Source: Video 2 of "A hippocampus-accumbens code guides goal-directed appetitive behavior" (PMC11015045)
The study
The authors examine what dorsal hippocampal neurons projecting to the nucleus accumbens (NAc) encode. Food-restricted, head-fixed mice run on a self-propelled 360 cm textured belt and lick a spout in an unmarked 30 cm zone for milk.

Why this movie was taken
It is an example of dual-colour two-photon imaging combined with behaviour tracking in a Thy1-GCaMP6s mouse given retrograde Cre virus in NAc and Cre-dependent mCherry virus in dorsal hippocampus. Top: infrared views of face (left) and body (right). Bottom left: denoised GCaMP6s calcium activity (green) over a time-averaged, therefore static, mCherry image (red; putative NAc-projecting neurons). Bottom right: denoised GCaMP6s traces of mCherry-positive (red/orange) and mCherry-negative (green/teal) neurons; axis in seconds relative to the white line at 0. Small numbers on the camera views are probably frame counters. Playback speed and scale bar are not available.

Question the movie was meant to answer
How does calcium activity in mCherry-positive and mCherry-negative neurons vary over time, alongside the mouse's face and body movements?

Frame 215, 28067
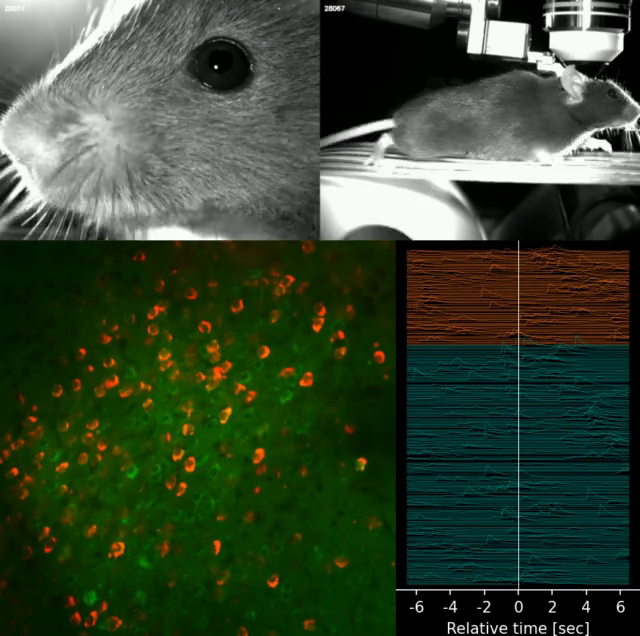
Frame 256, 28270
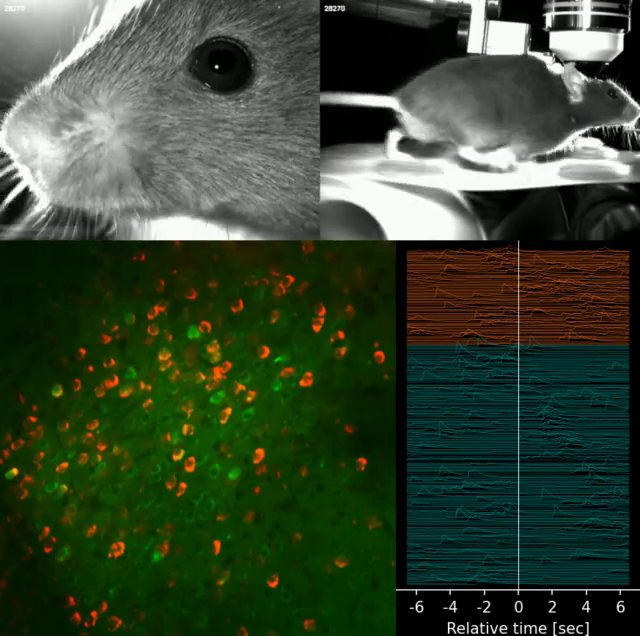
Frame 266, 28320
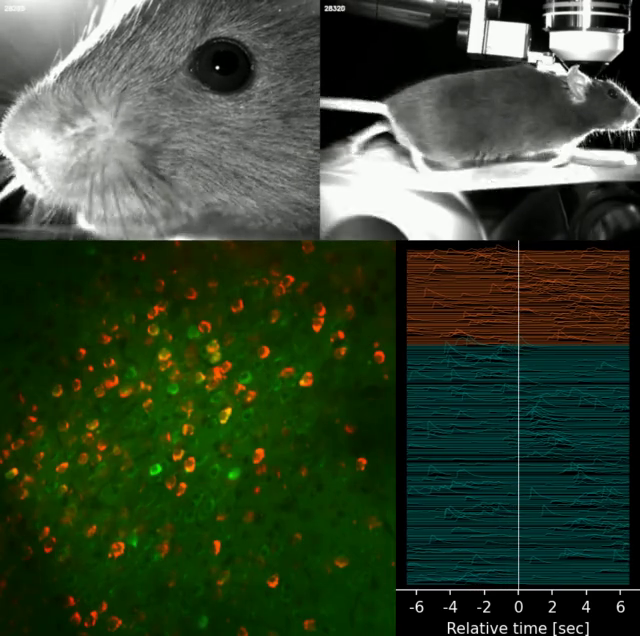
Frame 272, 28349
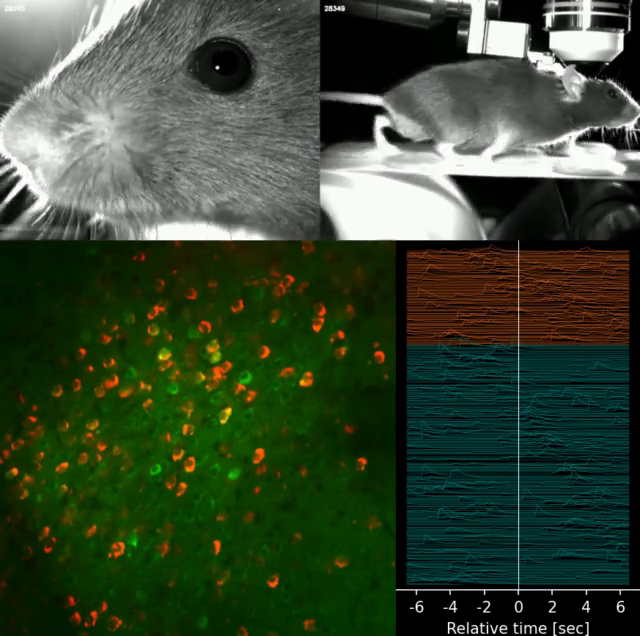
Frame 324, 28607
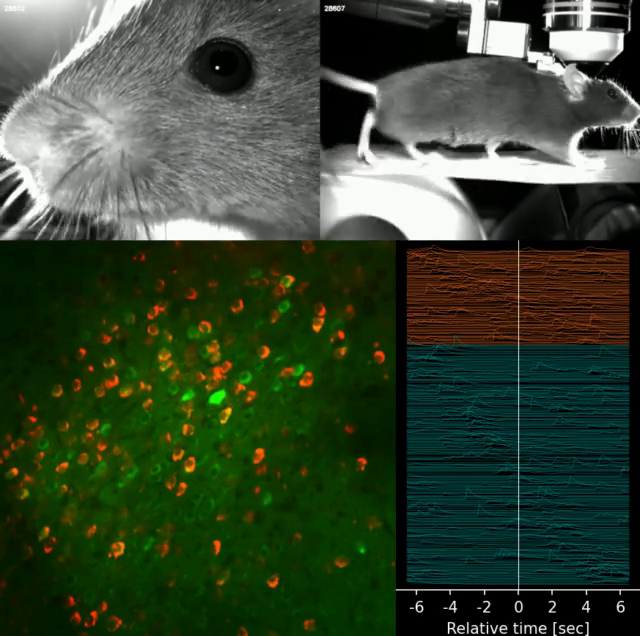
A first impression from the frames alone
The same accumbens-projecting cells co-activate during licking and again about 9 s later during running, like a linked assembly. Seen: around frame 202, as licking resumes in a stationary mouse, several mCherry-positive cells brighten within about a quarter of a second. Around frame 332 the upper-middle pair and the central cell at the same positions come on together in a running mouse with no licking. Part of the set (the central cell and the dominant soma) is also jointly bright around frames 32 to 36, and the upper pair is active around frames 261 to 273. The contexts share no obvious position, posture or lick state, so one lick, reward or place explanation does not cover them. Inference: these may be projection-defined neurons with shared input, overlapping multiple fields, or reactivation of an assembly. In CA1, sharp-wave-ripple reactivation during immobility could explain the licking event but is less likely during running. Close spacing could also mix signals through shared neuropil.

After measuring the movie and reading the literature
Same accumbens-projecting cells flash together while licking and running
In one mouse, three hippocampal cells that probably project to the accumbens switched on together within about a fifth of a second when the halted animal resumed licking, and again 9 seconds later while it ran without licking, but that lick-free repeat was seen only once.

The evidence against comes first. The claim that the same cells activate together outside licking rests on one event. Without it, the correlation among the three core cells in lick-free running falls from 0.44 to 0.05. Needed tests that cannot be run here are whole-session correlation after removing lick, place and speed, a field recording, and raw-data neuropil correction.

What is seen is this. When a halted mouse resumes licking, five of 53 mCherry-labelled (putatively accumbens-projecting) ROIs brighten within about 0.2 s, at frames 190 to 193, as do three of 99 unlabelled ones. The first reader's frame 202 is already decay, under a whole-field flash. About nine seconds later three of the five, the upper-middle pair and the central cell, rise together at frames 327 to 329, to 69-100% of their maxima. The mouse is trotting with no visible tongue. The other two join only weakly. Background rings are flat in both events.

The trio rises together in three episodes in the movie. The remaining one, at frames 29-34, is in a running mouse but its tongue is out at frames 28 and 32, so the first reader's lick-free reading of it is wrong. With the licking event removed the trio ranks 11th of 11,480 labelled trios, but unlabelled trios reach that level about as often. Population synchrony is no higher than in shifted data.

No single behaviour explains all three. Two of four clean lick starts recruit the trio and two recruit none of it. Belt landmarks place the frame-330 event where the mouse had passed at about frames 94-104, when the trio did not co-rise. I therefore favour overlapping, context-dependent lick, place and speed tuning, which the paper shows is enriched in this population, with one additional overlap. This is inference and only moderately likely (45%). A linked group with shared input is the main rival (25%).

In the second imaging movie, displayed cells co-rise in and out of licking, but labelled and unlabelled alike. 

I found no co-activity analysis in Figs 3-8, the text searched or the supplement captions. CA1 assemblies in place-reward memory and CA1 synchrony across immobility and locomotion are known. What is left is a three-cell, one-mouse instance in labelled cells: a lead, not a finding.

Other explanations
1. Linked assembly or shared input across lick and run: about 25%. For: 3 trio episodes; correlation survives removal of event 1; neither licking nor place alone covers all three. Against: the lick-free part is 1 event and correlation vanishes without it. 
2. Ripple burst at the lick stop with an unrelated later overlap: about 10%. For: 5 of 53 mCherry+ cells within about 0.2 s while halted. Against: only 3 of 99 negative cells rise; running episodes unexplained; no LFP. Cannot be tested here. 
3. One shared belt place: about 10%. For: similar patches under the mouse at 29-34 and 252-262, with joint rises in both (the second weak and flash-contaminated); at 324-332 spots begin on the belt, possibly a texture boundary where place fields cluster. Against: the white bar passes at about 80-90 and 312-318 and spots start by about 94 and 324, so frames about 94-104 match event 2, and the trio did not co-rise there (0 of 1 matched pass). Event 1 is elsewhere. 
4. Chance overlap among sparse traces, with selection of cells by eye: about 5%. 
5. Motion, flash or demixing artefact: about 5%. For: flashes at 202-203, 210, 257-261; CNMF output, not raw data. Against: no flash in 186-196 or 322-336; rings flat; centres 55-227 px apart.

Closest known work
PMC11015045 (source, opened): same data; enriched lick, speed and place conjunctive single-cell coding; no co-activity analysis found. 
PMC6424821 (passages opened; nearest on assemblies in this circuit): spatially tuned CA1 assemblies reinstated in place-reward memory and a dCA1-to-NAc pathway needed for it; tetrodes, 25 ms, freely moving. 
PMC12517686 (passages opened; nearest on cross-state synchrony): CA1 pyramidal ensembles synchronous in both immobility and locomotion, theta-locked; no projection label, no reward licking. 
PMC7359370 (opening of abstract only): correlated ventral CA1 ensembles in fear memory. 
Left as new: the same three mCherry-labelled, putatively NAc-projecting cells co-rising at lick resumption and in lick-free running, one lick-free instance.

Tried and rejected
Onset at frame 202: rejected, rise is at 190-193. Frames 32-36 as lick-free: rejected. Drift: none detected. Whole-field flash as cause of the two main events: rejected. Exceptional population synchrony: not found. Simple lick response: 2 of 4 clean lick starts. Simple place field for event 2: 0 of 1 matched pass. Movie 3 as same field: no match, positive control worked at 0.81. Belt-edge odometry: strip saturated, uninformative. D is saturated in 62 frames, so its correlations are weak evidence. My first version listed two unused paper ids that I had not opened; removed.

